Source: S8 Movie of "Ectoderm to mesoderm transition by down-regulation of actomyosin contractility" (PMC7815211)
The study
The authors compare ectoderm and mesoderm from early Xenopus gastrulae, as single cells, small groups and tissue explants, and test what Rho/Rock-dependent actomyosin contractility does in the behaviour of each tissue.

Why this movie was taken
It belongs to a tissue assay on fibronectin-coated glass. A piece of ectoderm (inner layer of the animal cap) was cut out, left to heal and round up for about 45 min on a nonadhesive dish, incubated about 45 min more with the Rock inhibitor Y27632 (50 µM), then moved to the fibronectin dish and filmed. Other movies in the series show untreated ectoderm and other conditions. Single panel: bright field (grey) merged with Hoechst-labelled nuclei (blue). 10× objective, one image every 2.5 min; the printed clock (h:min:s) runs from 00:00:00 to 02:52:30. The scale bar is unlabelled; it is probably 100 µm, as in the matching figure.

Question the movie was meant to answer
How does an ectoderm explant behave on fibronectin over about 3 h when Rock is inhibited, in its area, its outline and the arrangement of its nuclei?

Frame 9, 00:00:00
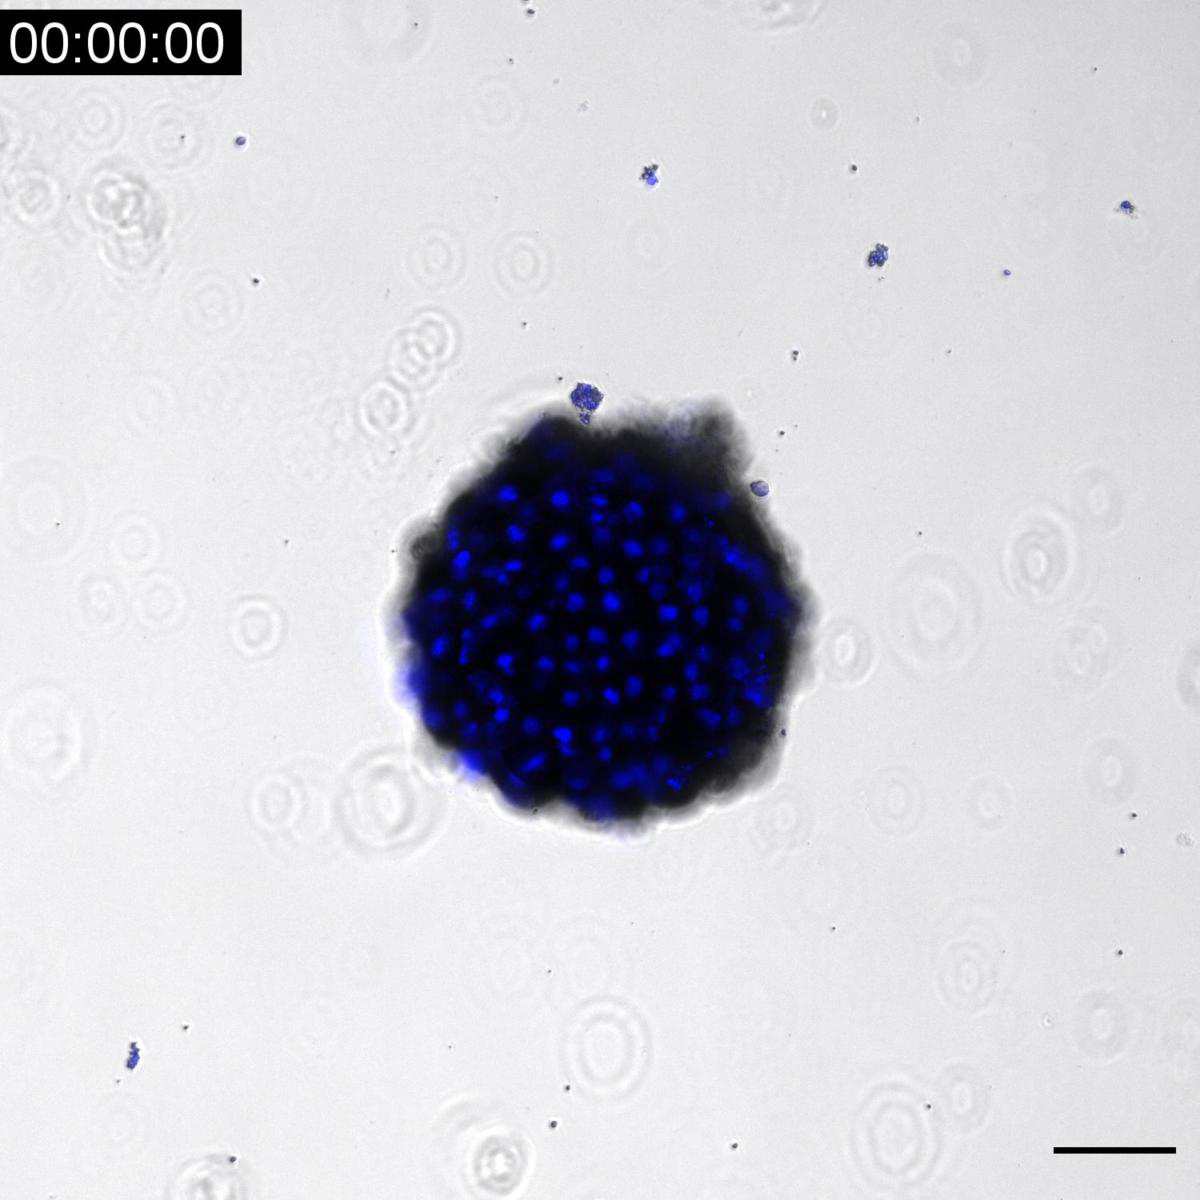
This is a piece of inner-layer ectoderm from the gastrula's animal cap, several cells deep, whose yolk-laden cells are normally held together by cadherin contacts. Beneath each membrane, an actomyosin cortex pulls tangentially; Rho activates Rock, which raises myosin II activity by promoting light-chain phosphorylation. That tension rounds cells and smooths tissue surfaces, and it also loads both cadherin junctions and integrin adhesions to fibronectin, the matrix that lines the blastocoel roof in the embryo. With Rock inhibited, the experiment asks how the balance shifts: weaker cortices could let cells flatten and rearrange over the glass, or could deprive them of the traction needed to move.

At this point the explant is still a compact, roughly round mass, about 330 µm across if the bar is 100 µm. It is thick and yolky enough to block the light, and its blurred rim suggests that the margin curves up off the substrate. No thin lamella extends onto the fibronectin, so spreading has not visibly begun. Hoechst-labelled nuclei are closely and fairly evenly packed. The margin is scalloped, with cells bulging individually and a looser lobe on one side; this may reflect low surface tension after 45 min in Y27632, or incomplete healing, which one frame cannot separate.

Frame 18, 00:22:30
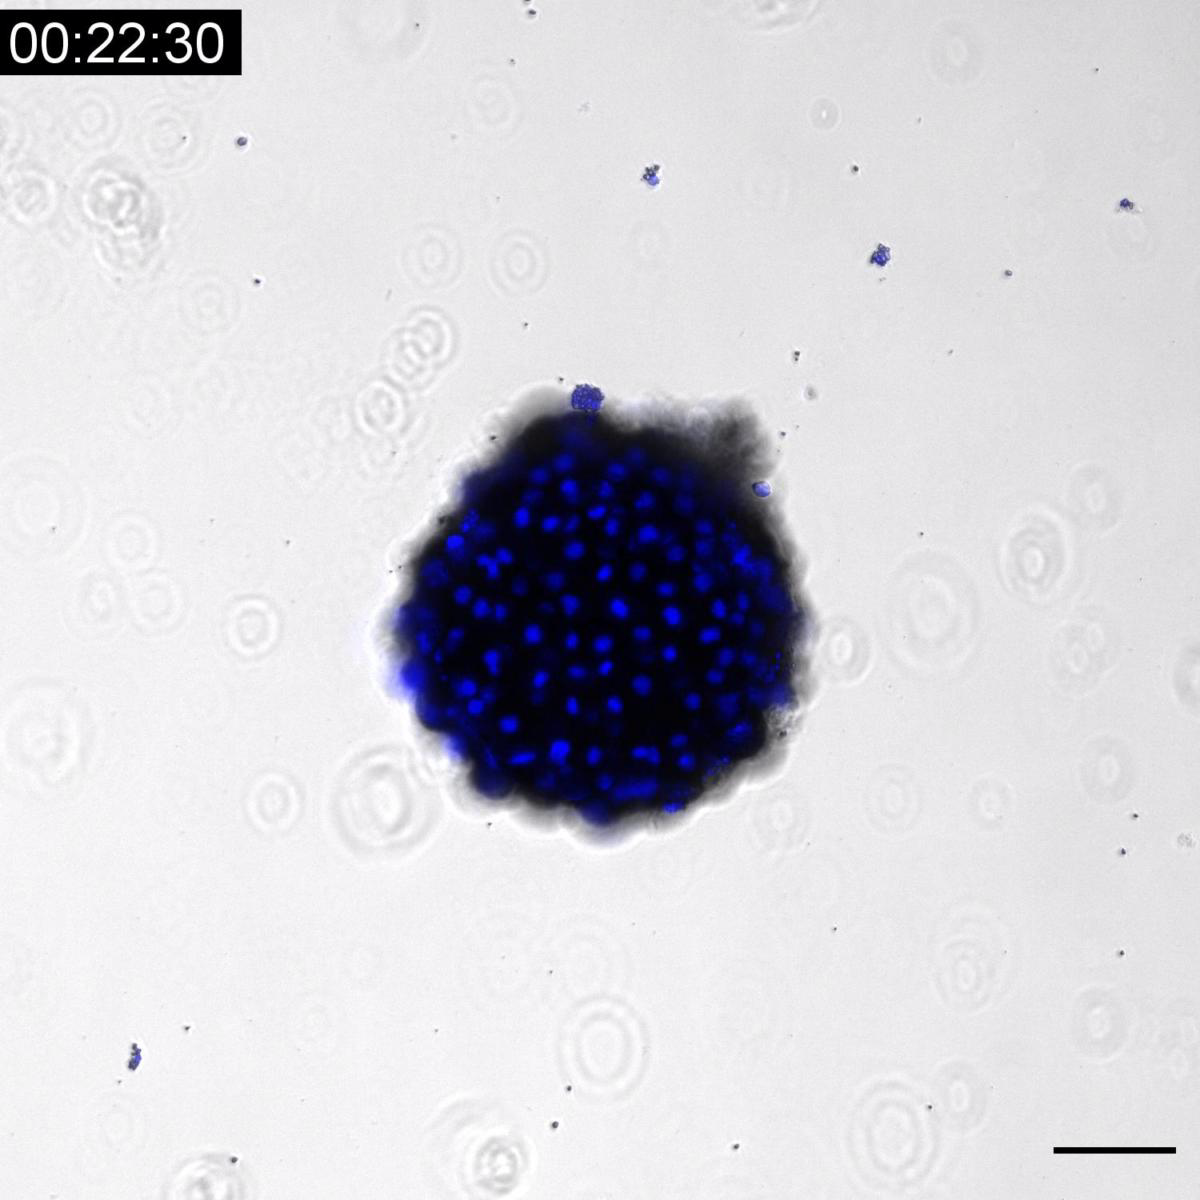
The explant is settling onto the fibronectin: its basal cells spread apart over the glass, but the tissue is not yet advancing as a sheet. Hoechst-labelled nuclei near the substrate move outward from the centre, by about 10 µm for those midway out if the bar is 100 µm, so that a patch of central nuclei covers roughly a quarter more area while neighbours stay neighbours. Probably the curved underside is flattening as integrins engage fibronectin, widening the contact beneath the rim. Some nuclei near the lower rim also come into sharper focus; a change in focal depth could explain that, but not the outward movement.

The outline hardly follows. It grows by about 5% in the first 12 min, as marginal cells bulge as rounded lobes rather than flat lamellae, and has begun to draw in again by 22:30. One cell or small group bulges out on the lower flank by about 5 min, next to a translucent granular body that is probably a damaged cell, and lies nearly flush again by about 20 min, so the edge moves without lasting advance there.

Low cortical tension under Rock inhibition would ease this deformation and let rim cells bulge. The scalloped edge persists, which fits weak surface tension better than incomplete healing, though the loose upper lobe also remains unresolved.

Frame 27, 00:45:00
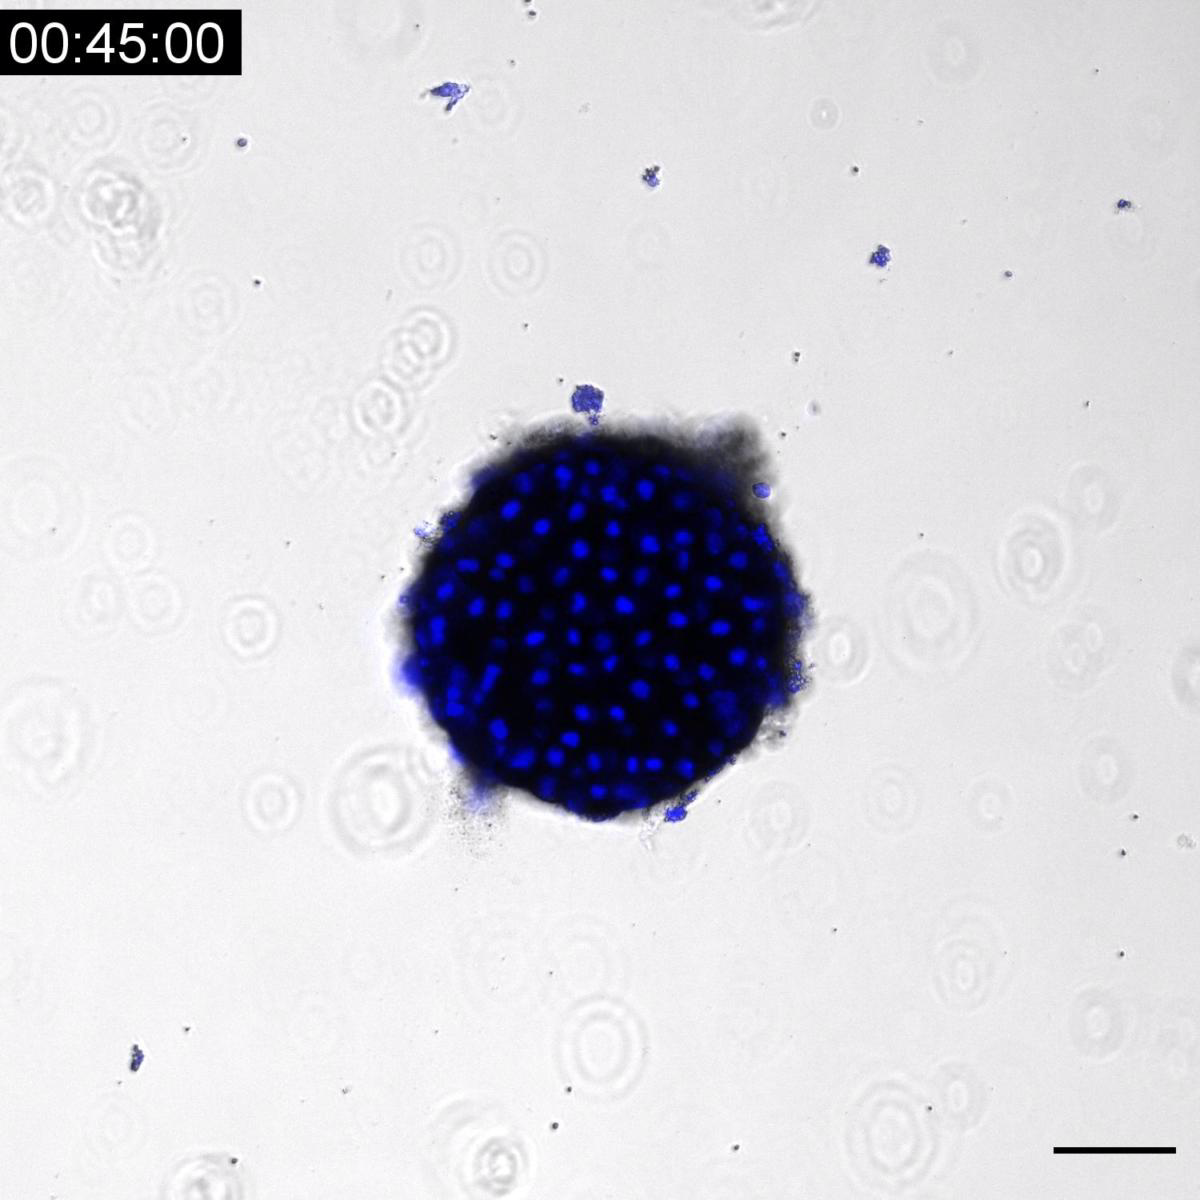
The explant is rounding and smoothing rather than expanding. Its outline shrinks by about 8% as lobes along the top and lower margin draw in, mostly by 35 min, and no lamella reaches over the fibronectin. Cadherin adhesion, plus whatever cortical tension the inhibitor leaves, could still pull rim cells into the mass; loss of loose cells may add to the smoothing. An untreated explant in the same series also shrinks and rounds at first, within about 20 min, so this phase is probably ordinary rounding and healing that inhibition delays or weakens. That qualifies my earlier reading that the scalloped edge reflects low surface tension alone.

Hoechst-labelled nuclei come into clear focus almost to the lower rim and are evenly spaced. The centre has stopped spreading, but nuclei farther out still move outward by several micrometres while the outline shrinks, so the underside is probably flattening further beneath a receding overhang.

On the lower flank a blurred lobe is left protruding as its neighbours draw in. It darkens by about 35 min, then between 42:30 and 45:00 gives way to a spray of fine granules around a diffuse Hoechst patch. This is probably lysis releasing yolk platelets. Granular material also gathers elsewhere at the rim, suggesting that poorly attached cells are being lost, whether from dissection damage or weakened cortices.

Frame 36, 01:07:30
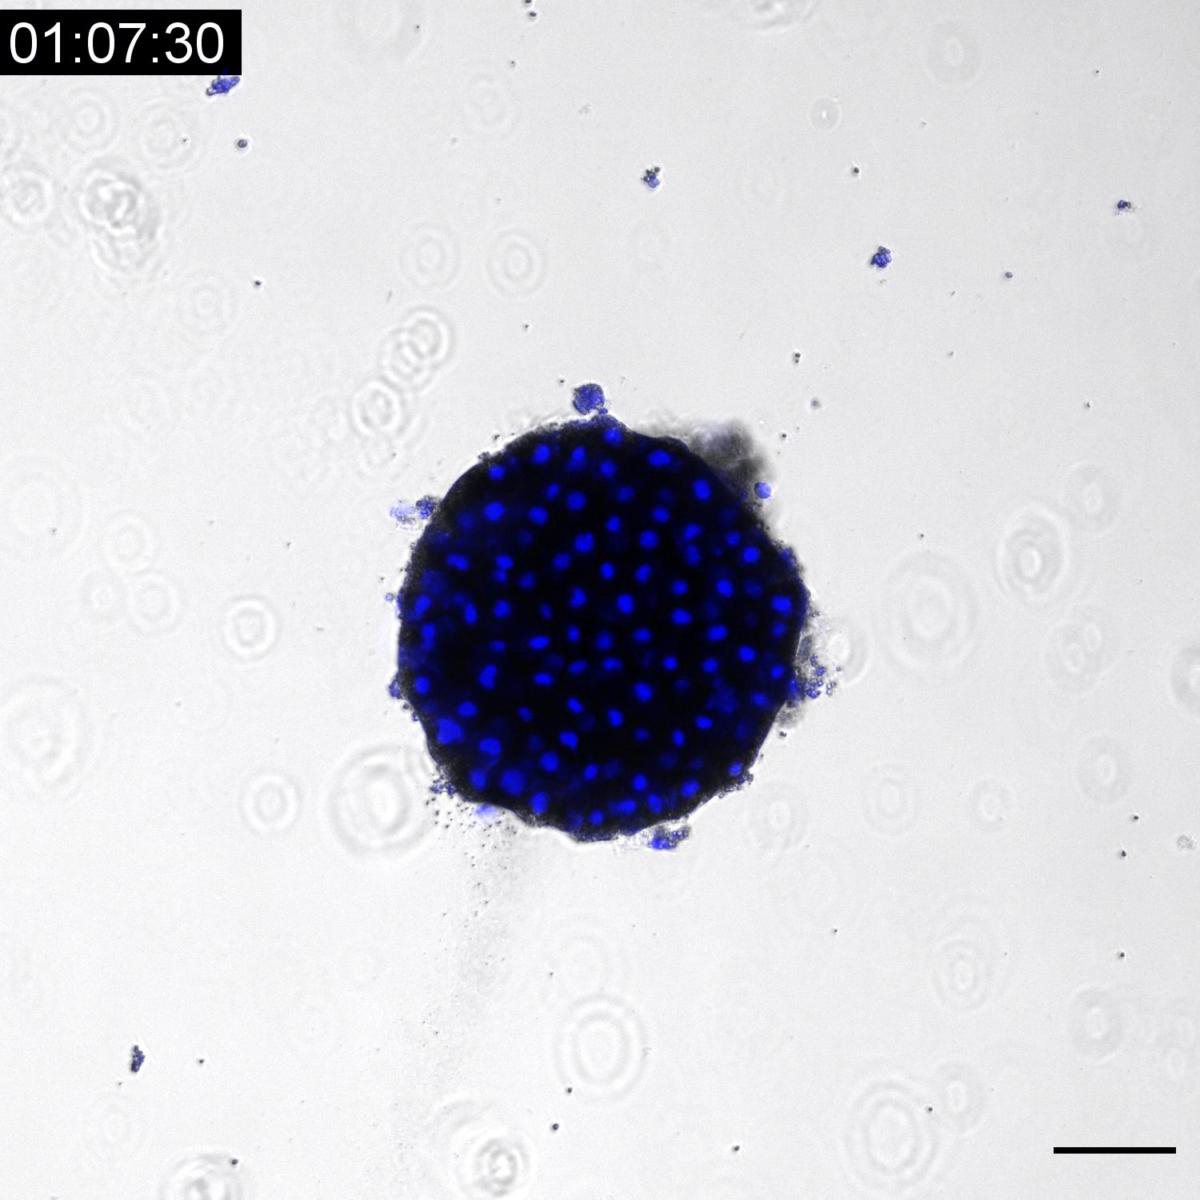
The explant has begun to spread, at first by widening its contact with the fibronectin beneath an overhanging rim. The blurred fringe gives way to a sharp margin on the left and top by about 60 min, and Hoechst-labelled nuclei come into focus almost to the edge. The lower margin also advances by roughly 15-20 µm if the bar is 100 µm, displacing attached debris outward. Marginal cells are therefore probably engaging integrins with the matrix, and reduced cortical tension would make flattening easier. The earlier smoothing may thus have included this hidden contact growth.

By 65 min the margin develops shallow concave arcs between small points. Some marginal cells may be adhering and protruding ahead of neighbours while cadherins keep them joined, but no broad lamella is resolved. Nuclei remain evenly distributed, with slightly wider spacing in places, so the tissue stays cohesive.

Granules stream away from the lysis site, then thin out, supporting local cell rupture. The loose upper lobe stays out of focus and is not incorporated.

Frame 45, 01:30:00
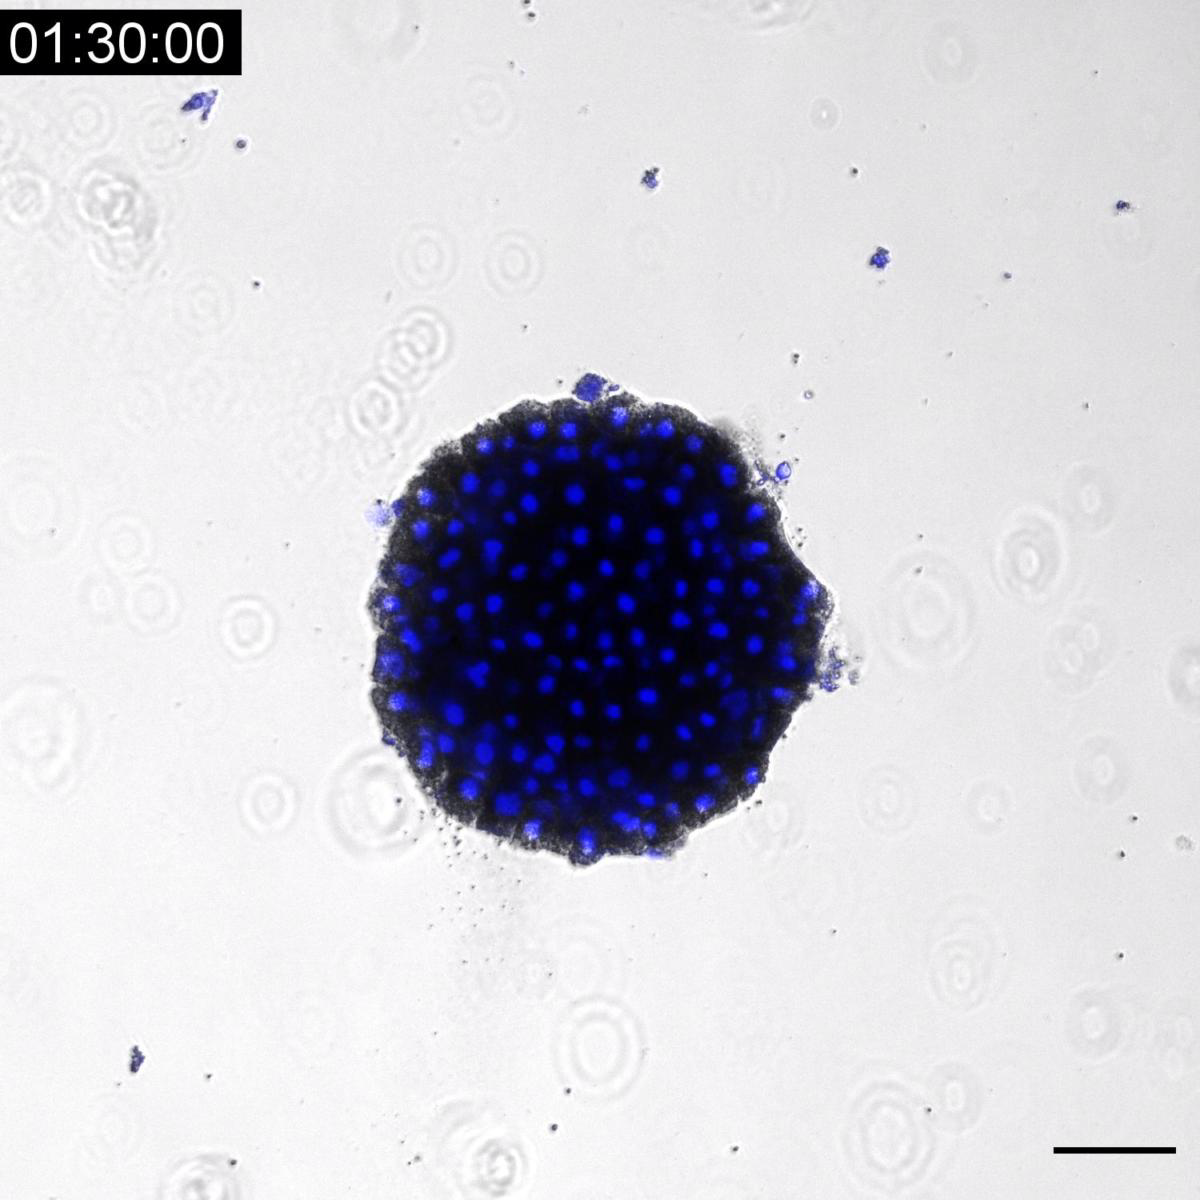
The explant is now clearly spreading: marginal cells advance over the fibronectin and thin out while staying joined to the mass. From about 01:15 the rim becomes translucent, first along the upper left and lower edges, then around most of the circumference. Individual granular cells with Hoechst-labelled nuclei now line it, and fine radial boundaries begin to show between some of them on the lower and left edges. The left, upper and lower margins move out about 15-25 µm, if the bar is 100 µm, enlarging the outline by roughly a fifth.

The translucent rim is only about one cell wide and the centre stays opaque, so thinning is mainly marginal. Adhesion to fibronectin evidently does not need full Rock activity; reduced cortical tension probably lets integrin-based protrusion outweigh rounding. Nuclei just inside the rim are carried outward by about 10 µm, whereas central ones separate only slightly and keep their neighbours, so wholesale cell mixing is not evident.

Spreading is uneven: one point advances on the right between concave or straight stretches, consistent with local adhesion pulling on cadherin-linked neighbours. The loose upper lobe shrinks from view as the margin advances and leaves scattered granules in its place, so part of it has probably broken up rather than joined the tissue.

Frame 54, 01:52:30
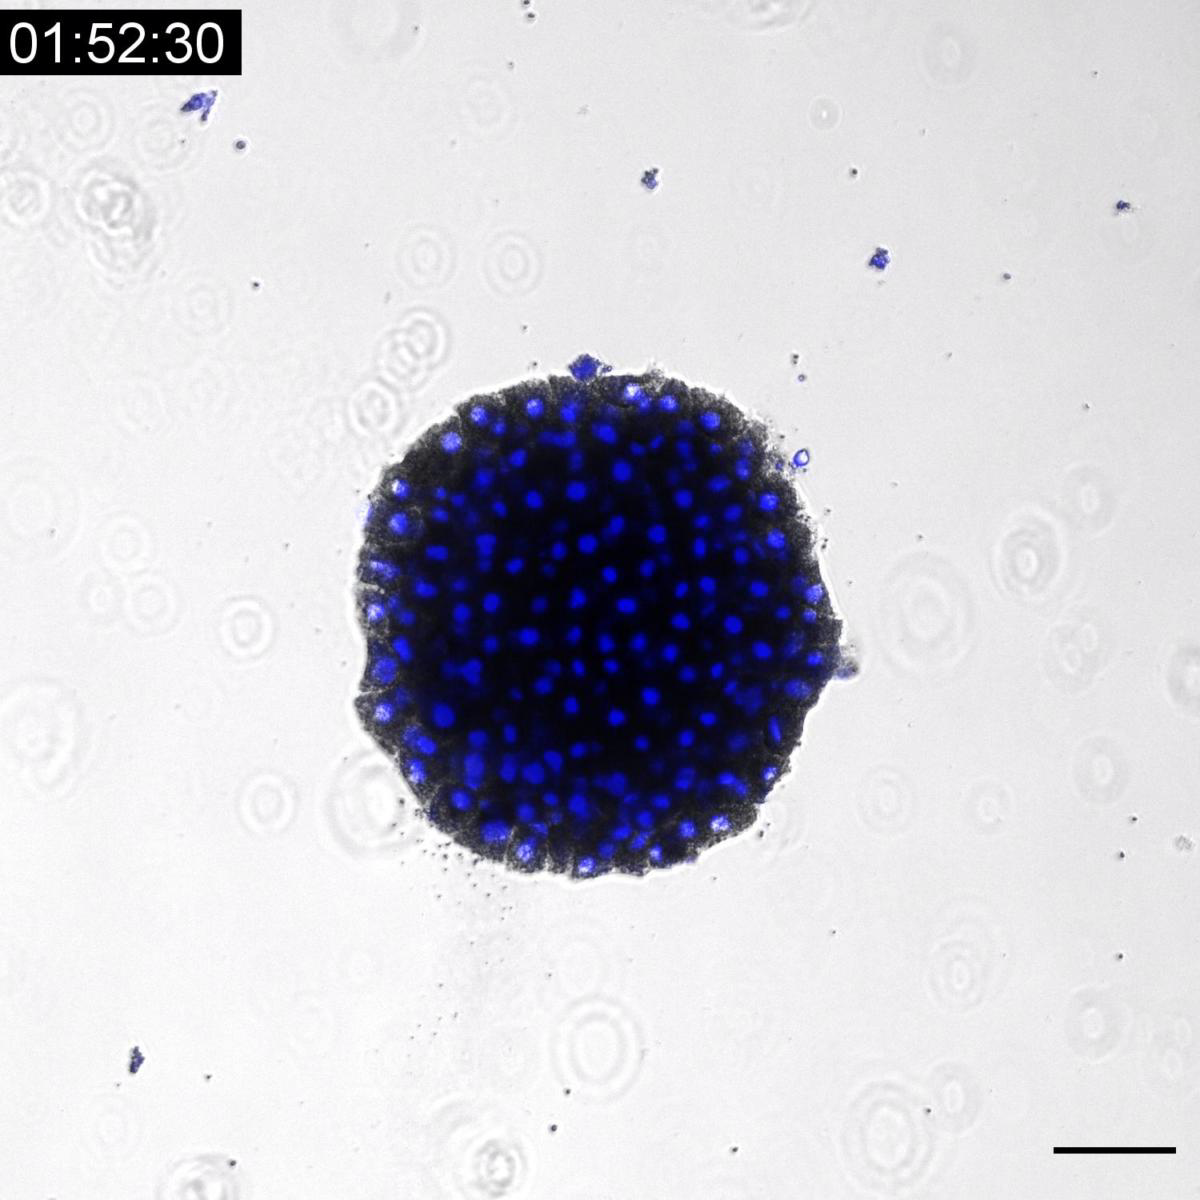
The explant keeps spreading as a cohesive sheet, with its marginal row of cells advancing over the fibronectin. Most of the upper, left and lower margin moves out about 10-20 µm, if the bar is 100 µm, enlarging the outline by roughly 16%. A loose Hoechst-positive cell or fragment at the top is carried outward with the margin.

On the right, the earlier point barely advances while the concave stretch above it fills in, mostly after 01:45. Neighbouring cells are therefore catching up, and the outline becomes rounder. Linked cells probably spread the pull from local adhesions along the edge.

Radial clefts sharpen between rim cells on the left and lower flanks. Thinning may simply reveal these boundaries, or cell contacts may be partly opening; no cell is seen to break away from the edge.

Central nuclei keep their arrangement while those farther out shift outward, so the interior is drawn along with little lateral mixing. Nuclear density hardly falls, however, because a few faint nuclei appear in the spaces between the brighter ones from about 01:37 and gain contrast. These are probably deeper cells nearing the substrate; a small focus change could also reveal them. The opaque centre shows that the tissue remains thick.

